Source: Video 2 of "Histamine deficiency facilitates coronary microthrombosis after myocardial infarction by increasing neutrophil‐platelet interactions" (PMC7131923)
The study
The authors compare wild-type mice with mice lacking histidine decarboxylase (HDC), the enzyme that makes histamine, and study blood cells, heart function after infarction and chemically injured arteries.

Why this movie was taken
It is a live view of a mesenteric arteriole (120-200 µm wide) in an anaesthetised HDC-EGFP reporter mouse. EGFP (green) marks HDC-expressing cells, mostly neutrophils and some monocytes. Washed donor platelets labelled with DiD (red) were injected through the tail vein; in both Video 1 and Video 2 the donor is taken to be wild-type. Filming starts 1 min before filter paper soaked in 10% FeCl3, which injures the vessel wall, is laid on the vessel for 1 min, then continues for 25 min. Fluorescence microscope, 130×, about 5.2 s between frames; the printed clock runs from 0 to 26 min 55 s. Scale bar 250 µm.

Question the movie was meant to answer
Where are the red platelets and the green cells before, during and after the FeCl3 treatment, and how do they move or settle relative to the vessel wall and to each other?

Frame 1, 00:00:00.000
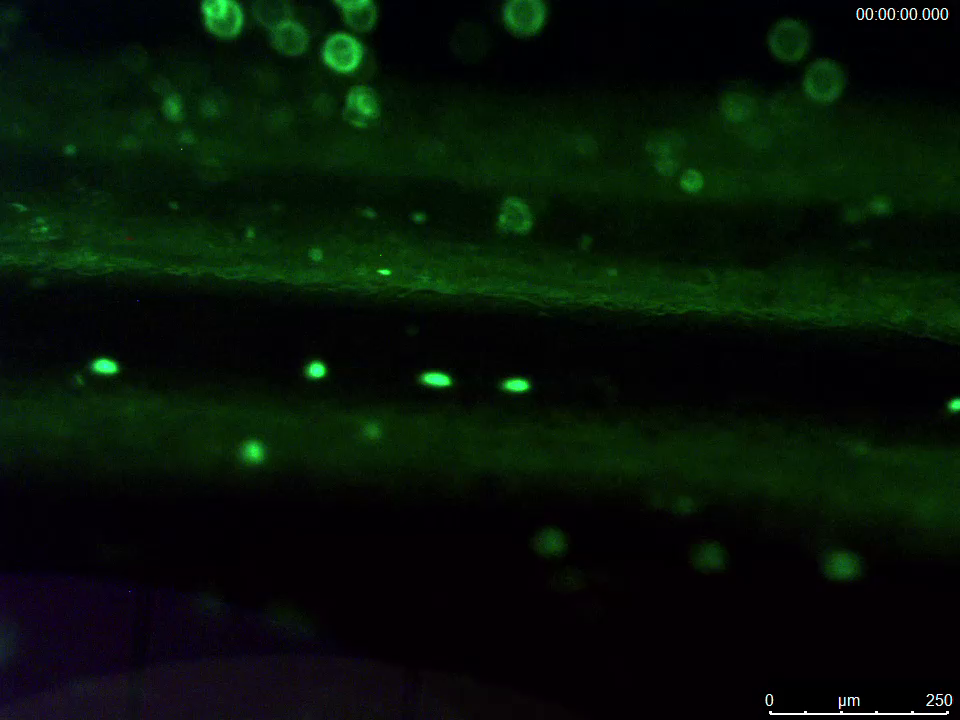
A mesenteric arteriole is a muscular tube lined by endothelium, which normally keeps flowing blood from sticking by releasing nitric oxide and prostacyclin and by covering the collagen beneath it. FeCl3 is known to damage this lining through oxidative and red-cell-dependent effects. Platelets can then adhere, activate and recruit one another, and activated platelets can bind neutrophils through P-selectin and PSGL-1. The experiment asks how DiD-labelled donor platelets and HDC-EGFP leukocytes, mostly neutrophils in this mouse, share that response.

The vessel is now in its uninjured baseline. Faintly fluorescent, probably wall or perivascular tissue flanks a dark channel about 140 µm across, a width that fits the arteriole lumen, though a companion vessel may lie alongside. A few strongly HDC-EGFP-positive cells lie spaced out near one edge of this channel; several look stretched along its axis, probably smeared by movement during exposure, although one frame cannot separate flowing, rolling and attached cells. The dimmer discs and rings outside are probably out-of-focus HDC-expressing cells in the tissue, or autofluorescent fat cells. No DiD-positive aggregate is visible, so there is no thrombus yet; single platelets may be too small, fast or dim to register.

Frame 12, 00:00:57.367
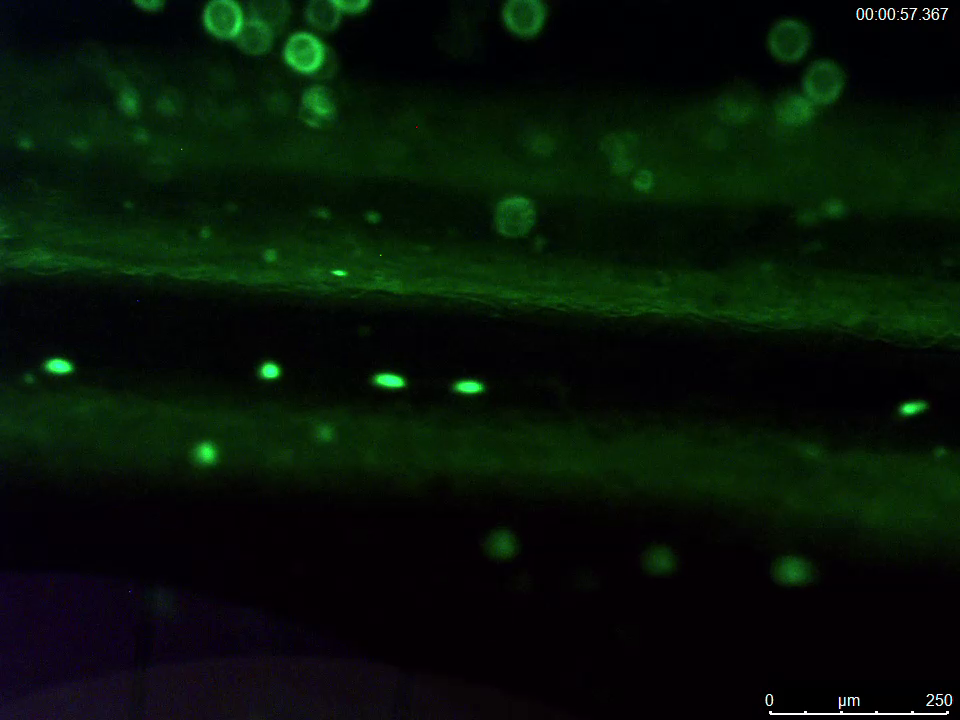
The vessel is still in its uninjured baseline, just before FeCl3 is due, and no DiD-positive aggregate has formed. The mesentery itself slides about 65 µm along the vessel axis, fastest in the first half minute, probably through gut movement or tissue settling.

The bright HDC-EGFP cells move with it: they keep their spacing to one another, to a small cell in the wall and to cells in the flanking tissue. They are therefore neither flowing nor detectably rolling. The elongated cells keep their shapes while a neighbour stays round, so the earlier idea of motion smear is unlikely. They may be adherent leukocytes, or resident cells in or around the wall, including mast cells, which are known to make HDC; this view cannot separate depths.

Other leukocytes are probably travelling nearby. Faint, blurred HDC-EGFP bodies appear at different places in almost every frame along the outer side of the wall nearest the bright cells and in the dark zone beyond it, while none is seen moving in the arteriole channel. That fits cells flowing or rolling through a companion vessel, although 5 s intervals are too long to follow any one of them. Large rings that stay put as everything else slides lie in another layer or in the optics, and are not vessel-associated leukocytes.

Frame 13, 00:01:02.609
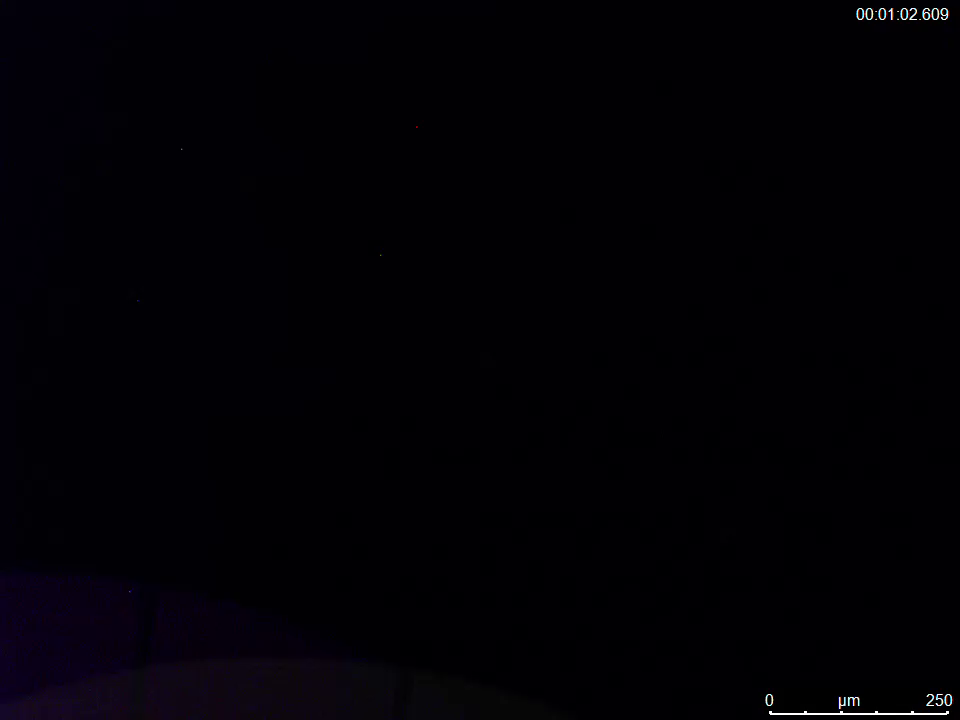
FeCl3 exposure has probably just begun, but the vessel's response is hidden. HDC-EGFP cells, wall and surrounding tissue all vanish together within one 5.2 s interval, right at the planned one-minute mark. Cells in different layers would not all lose EGFP at once, and tissue glow would not go with it, so this is not cell death, detachment or washout. More likely the filter paper is blocking the view or the excitation light has been shut off; the camera still records stray light at the frame edge.

If the paper is on, ferric ions should be diffusing inward from the outer wall toward the endothelium. In other FeCl3 studies, iron drives red cells and plasma proteins to accumulate on the endothelium, and platelets then adhere. None of that can be judged here. The tiny DiD-like specks keep exactly the same positions while all tissue disappears, so they are camera pixels, not platelets.

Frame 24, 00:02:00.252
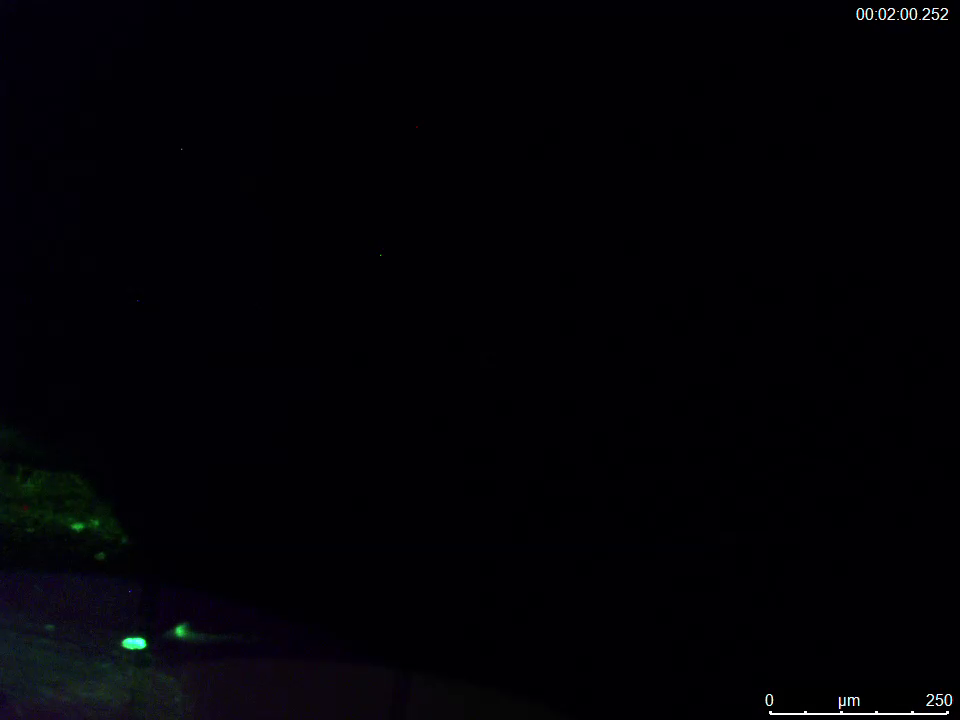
The FeCl3 exposure probably continues over most of the vessel, but one edge of the tissue has come back into view. Complete darkness lasts until at least 1:39. By 1:49 a patch of EGFP-bright tissue and several cells appear together along a sharp boundary, with the rest still dark. That favours an opaque paper shifting or lifting over a mere loss of excitation, and cells do not switch on EGFP this fast.

The exposed HDC-EGFP cells hold their places and shapes from 1:49 to 2:00, so they are neither flowing nor rolling detectably, and their fluorescence has survived. The brightest spans about 30 µm, more than one neutrophil, so it may be a cluster, a resident cell or out-of-focus glare.

By 2:00 a faint DiD-like spot has appeared within the tissue patch, away from the fixed camera pixels. It could be an early platelet deposit, but one dim sighting cannot establish adhesion. The covered lumen, where a thrombus might be starting, remains unreadable.

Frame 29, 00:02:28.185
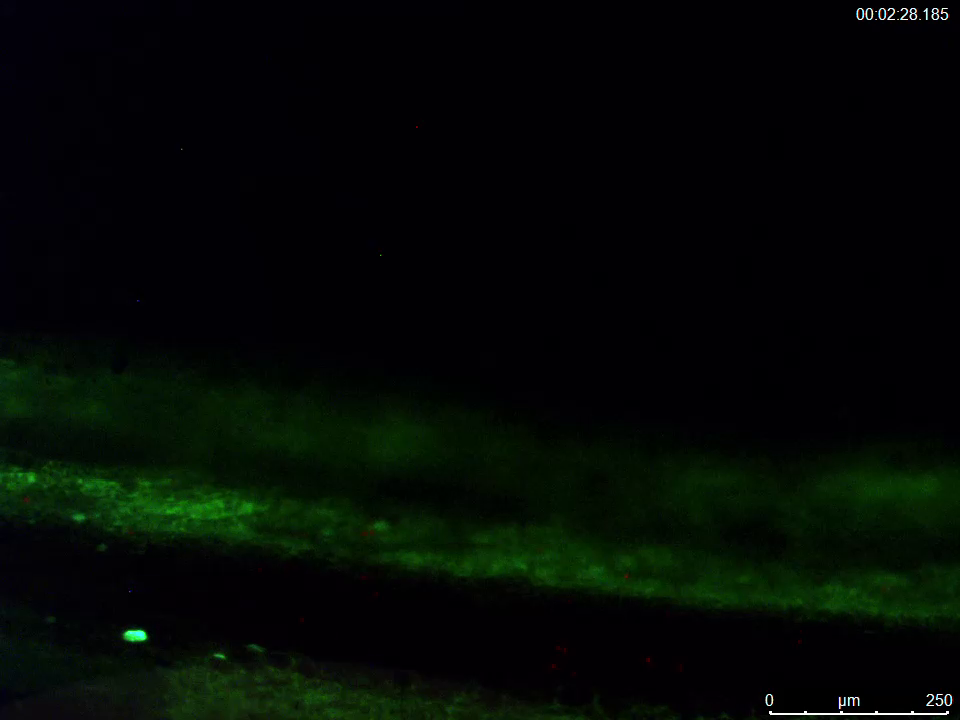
The FeCl3 exposure has ended, and the injured vessel is now probably collecting its first platelets, though no wall-spanning thrombus has formed. The paper clears the vessel by 2:05, about a minute after it went on, again exposing the fluorescent wall beside a dark channel about 140 µm wide, probably the lumen.

The DiD-like spot seen at 2:00 keeps its place in the wall tissue throughout, which strengthens the case for a small attached deposit. Another spot near the wall edge lasts only a frame or two. By 2:28 scattered small DiD spots dot the channel, some loosely grouped. They may be platelets sticking to damaged endothelium or exposed matrix, or passing clumps; frames 5 s apart cannot settle which.

The brightest HDC-EGFP cell stays put. Its smaller elongated neighbours also hold position but dim, perhaps from focus change, bleaching or quenching by iron. DiD spots do not gather around these cells, so platelet–leukocyte binding is not evident yet.

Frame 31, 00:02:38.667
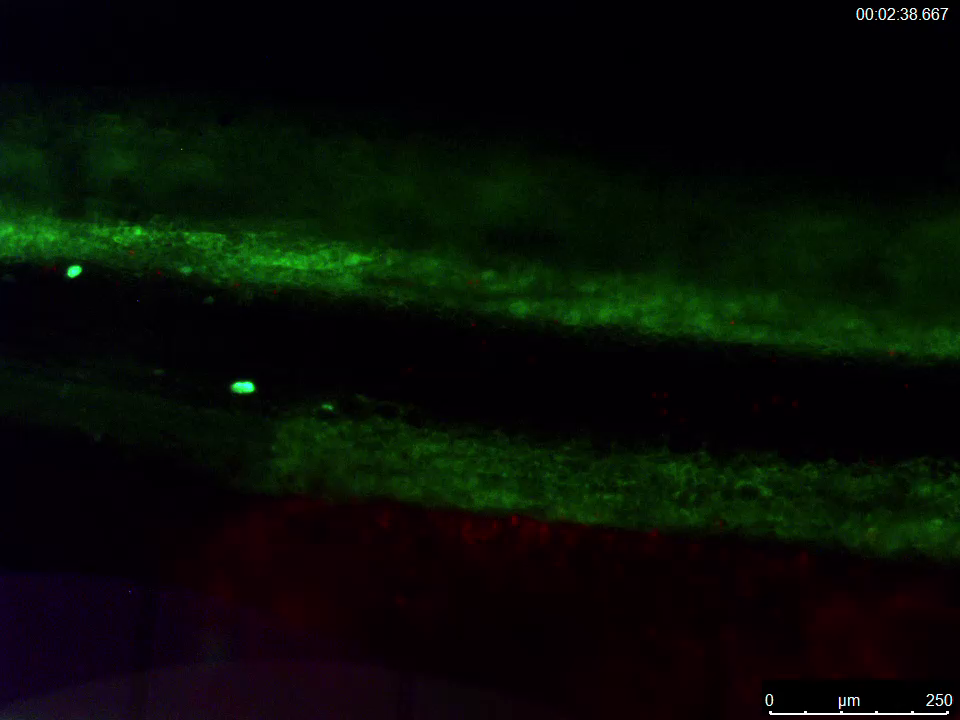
At least some DiD-labelled platelets are now attached rather than flowing, as early adhesion to an injured wall would produce. The field shifts about 380 µm, probably as the operator recentres, and many DiD spots at the wall and in the dark channel keep their places relative to wall landmarks. Drifting clumps would not, so this strengthens the adhesion reading over passing aggregates. The deposits stay small and scattered, with little visible growth in 10 s.

Beyond the channel's other wall, the shift reveals diffuse DiD-channel signal with brighter specks along the tissue border. This could be platelets in a companion vessel or deeper plane, but also stray light or background; its arrival was not seen, so it cannot be called new accumulation.

The brightest HDC-EGFP cell and its small neighbour remain fixed, with no obvious DiD gathering around them. A second bright HDC-EGFP cell beside the opposite wall merely comes into view, so it is not evidence of recruitment.

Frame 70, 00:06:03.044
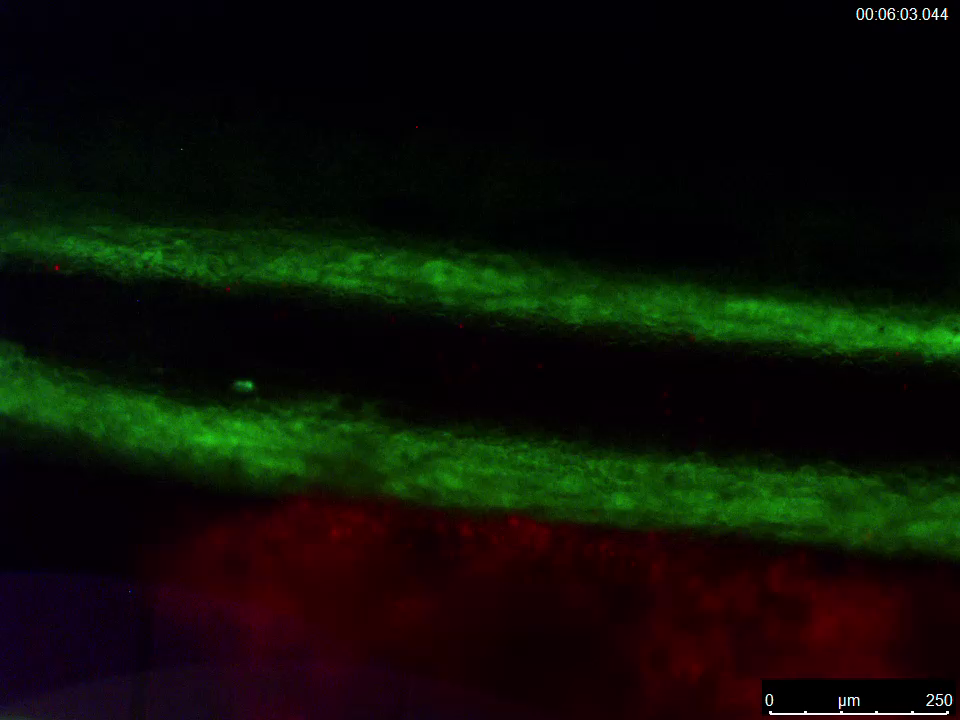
After FeCl3, the vessel still shows no growing thrombus; instead, the HDC-EGFP cells lose signal in place. The cell beside one wall fades until it is lost by about 4:54, while the brightest cell dims steadily but keeps its position and outline. This rules out detachment of that one and fits membrane damage with EGFP leakage, or quenching by acid and iron. Bleaching or defocus could contribute, although the wall brightens early in the interval.

Along the opposite wall, EGFP-channel glow extends over a previously dim stretch of roughly 350 µm. That is too coordinated for cell recruitment; recovery from quenching or oxidation-induced autofluorescence is more likely.

DiD-labelled platelet deposits remain sparse. One near the vanished cell becomes compact and then persists, some luminal groups fade, and the lumen stays open. Diffuse DiD-channel signal outside the vessel brightens around fixed specks, which could be platelet accumulation in neighbouring tissue or a companion vessel, or rising autofluorescence.

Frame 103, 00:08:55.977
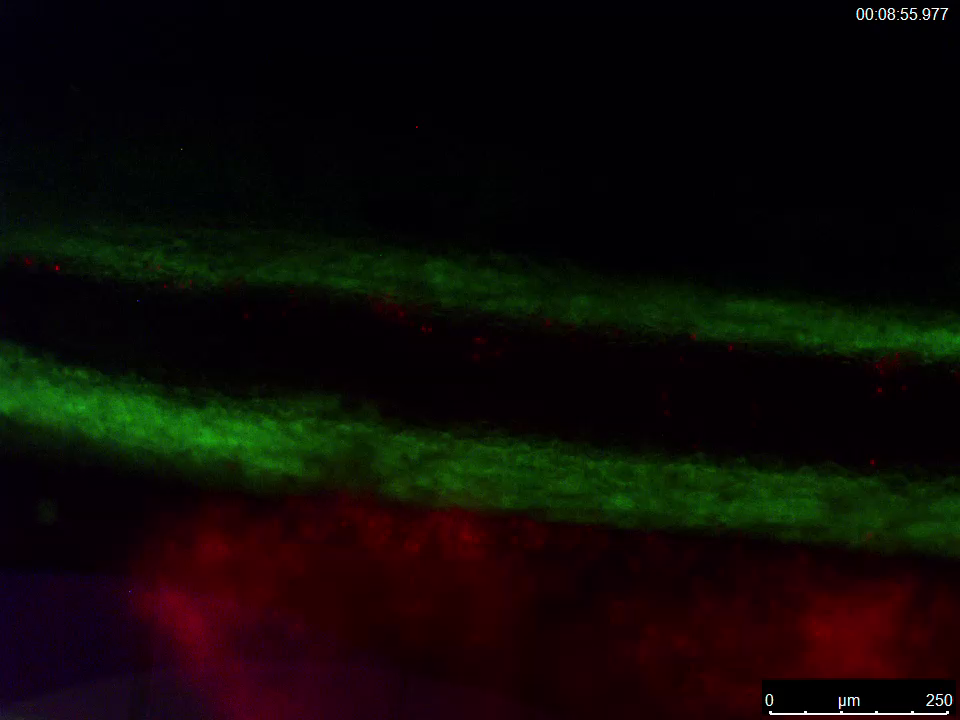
The injured vessel begins to gather more DiD-labelled platelets, but as scattered small groups rather than a growing thrombus. Until about 7:30 deposits stay sparse. By 8:56 several groups dot the luminal edge of the wall away from the last HDC-EGFP cell. Single deposits at this edge, at the opposite wall and in the channel hold position for a minute or more, so adhesion is real. Other aggregates are short-lived: a small group about 50 µm inside the channel brightens around 7:00 and is gone within some 15 s, as if platelets had stuck briefly and broken away, though focus could contribute. The new groups at 8:56 lie closer to the wall, so they are not that group returning. The channel stays open.

The last bright HDC-EGFP cell fades in place and is lost by 7:58, without DiD gathering on it. It fades faster than the adjacent wall, favouring leakage or local quenching over bleaching alone. The opposite wall dims too, perhaps from quenching or defocus.

Outside the vessel, the DiD-channel specks rearrange, so they are not all fixed as I said earlier; platelet movement in a companion vessel becomes more likely than static autofluorescence.

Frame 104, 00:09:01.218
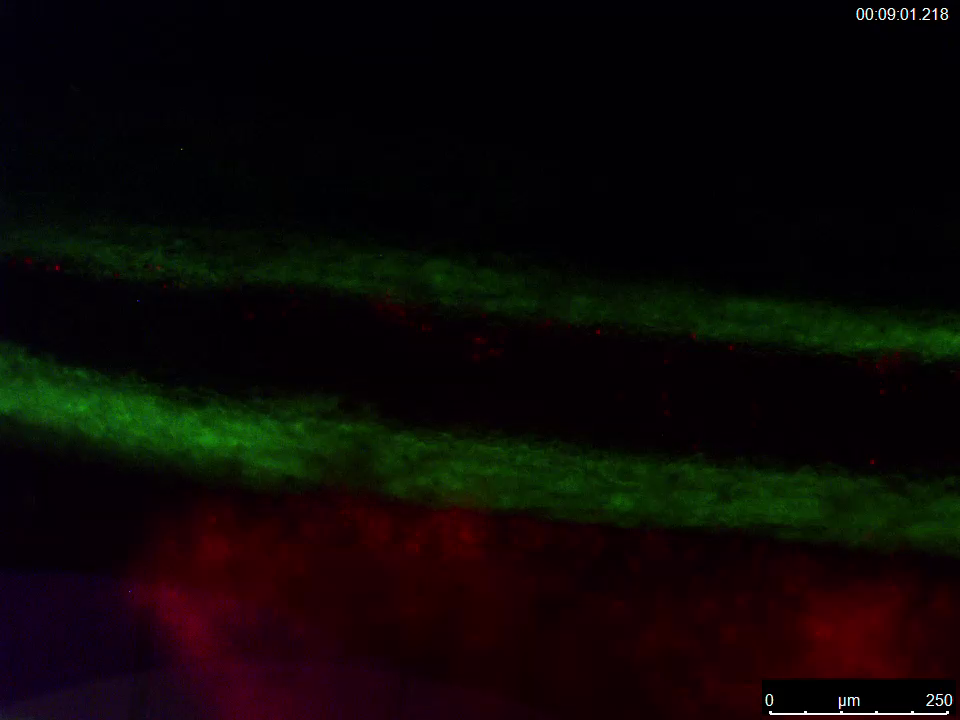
The injured vessel holds its sparse platelet deposits with no net thrombus growth over these five seconds. Most DiD-labelled groups along the luminal edge and in the channel keep their places, including the lone deposit at the opposite wall, which supports firm adhesion rather than drifting clumps. The group in mid-channel looks slightly denser, and a spot or two appears at the same luminal edge. These could be newly caught platelets or ones passing by, and one frame cannot tell which. The channel stays open.

A faint, blurred HDC-EGFP disc about 25 µm across, outside the vessel beyond the opposite wall, is gone now. It was possibly an out-of-focus leukocyte moving through neighbouring tissue or a companion vessel, but a single sighting does not establish that. No HDC-EGFP cell joins the platelets.

In the DiD-channel signal outside the vessel, small specks change while the broad bright patches stay put. This weakly supports moving platelets over a more stable background.

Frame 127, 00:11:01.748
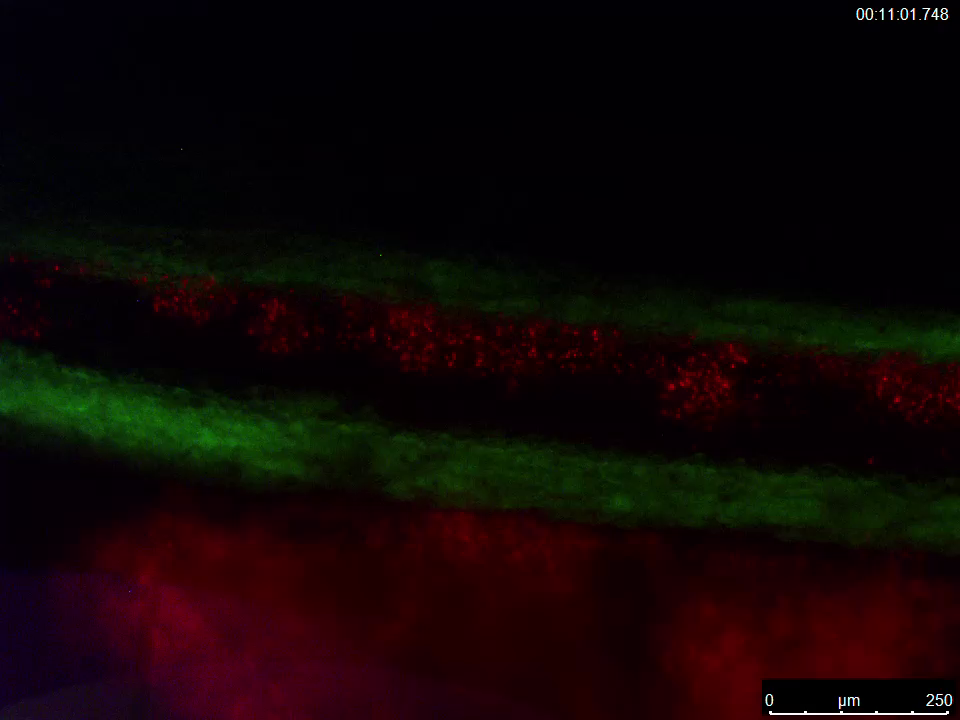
The injured arteriole has moved from sparse adhesion to true thrombus growth. By 9:22 small DiD-platelet groups thicken along one luminal edge. By 9:58 they form separate clusters, and by 11:01 several have nearly merged into a speckled band about 390 µm long. This acceleration suggests that adhered platelets are now recruiting others, probably through ADP, thromboxane A2 and thrombin. Unlabelled host platelets and fibrin probably fill the gaps between specks, so DiD understates the mass.

The densest cluster starts beside the wall and extends inward until it spans over half the projected lumen. It remains at roughly the same site for over a minute, which favours anchored growth over passing clumps. Depth is unresolved, so flow obstruction cannot be judged. The opposite wall's lone deposit does not grow, suggesting uneven injury or local flow.

No distinct HDC-EGFP cell joins the clusters. Outside the vessel, DiD-channel patches spread and rearrange, possibly platelets in a companion vessel.

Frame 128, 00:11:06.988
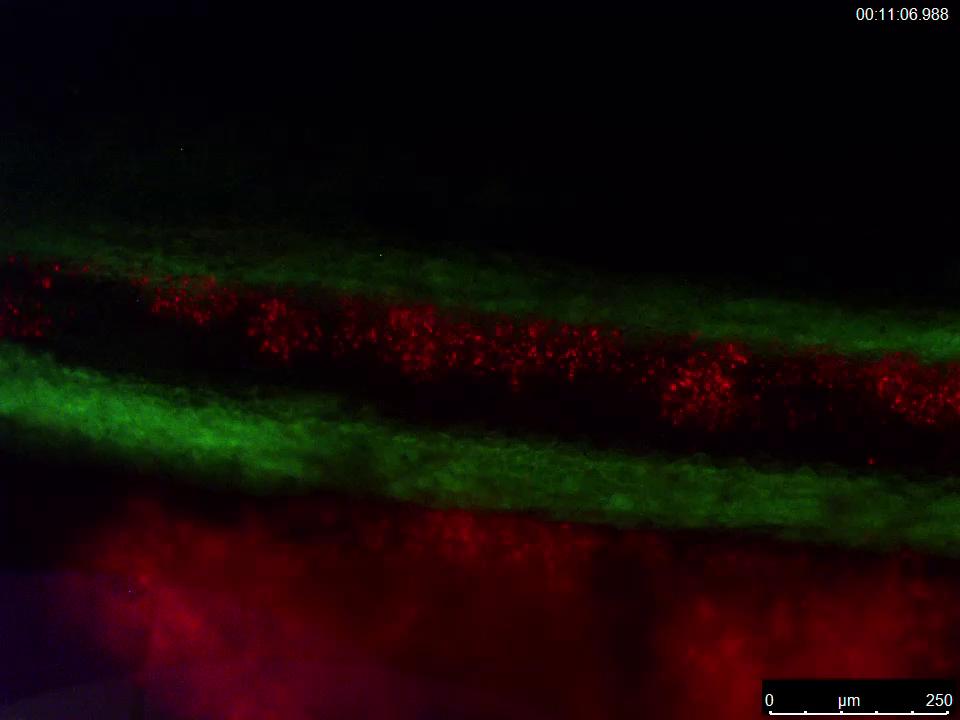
The thrombus along one luminal edge holds firm, with at most a slight gain in platelets over these five seconds. Each DiD-platelet cluster keeps its place and outline, including the dense one that reaches over halfway across the projected lumen. This strengthens the case for anchored aggregates, since flow has not carried a whole cluster away.

One smaller cluster near the wall reaches slightly farther inward, and a few more specks appear in the gaps between clusters. Platelets may be attaching to the exposed surface of the aggregates, but the wall and the DiD-channel signal outside the vessel also look somewhat brighter, so a small change in focus or light could reveal platelets already there. The same caution applies to the diffuse patches outside, whose broad pattern persists.

The lone deposit at the opposite wall still does not grow, so accumulation remains one-sided. No distinct HDC-EGFP cell joins the thrombus.

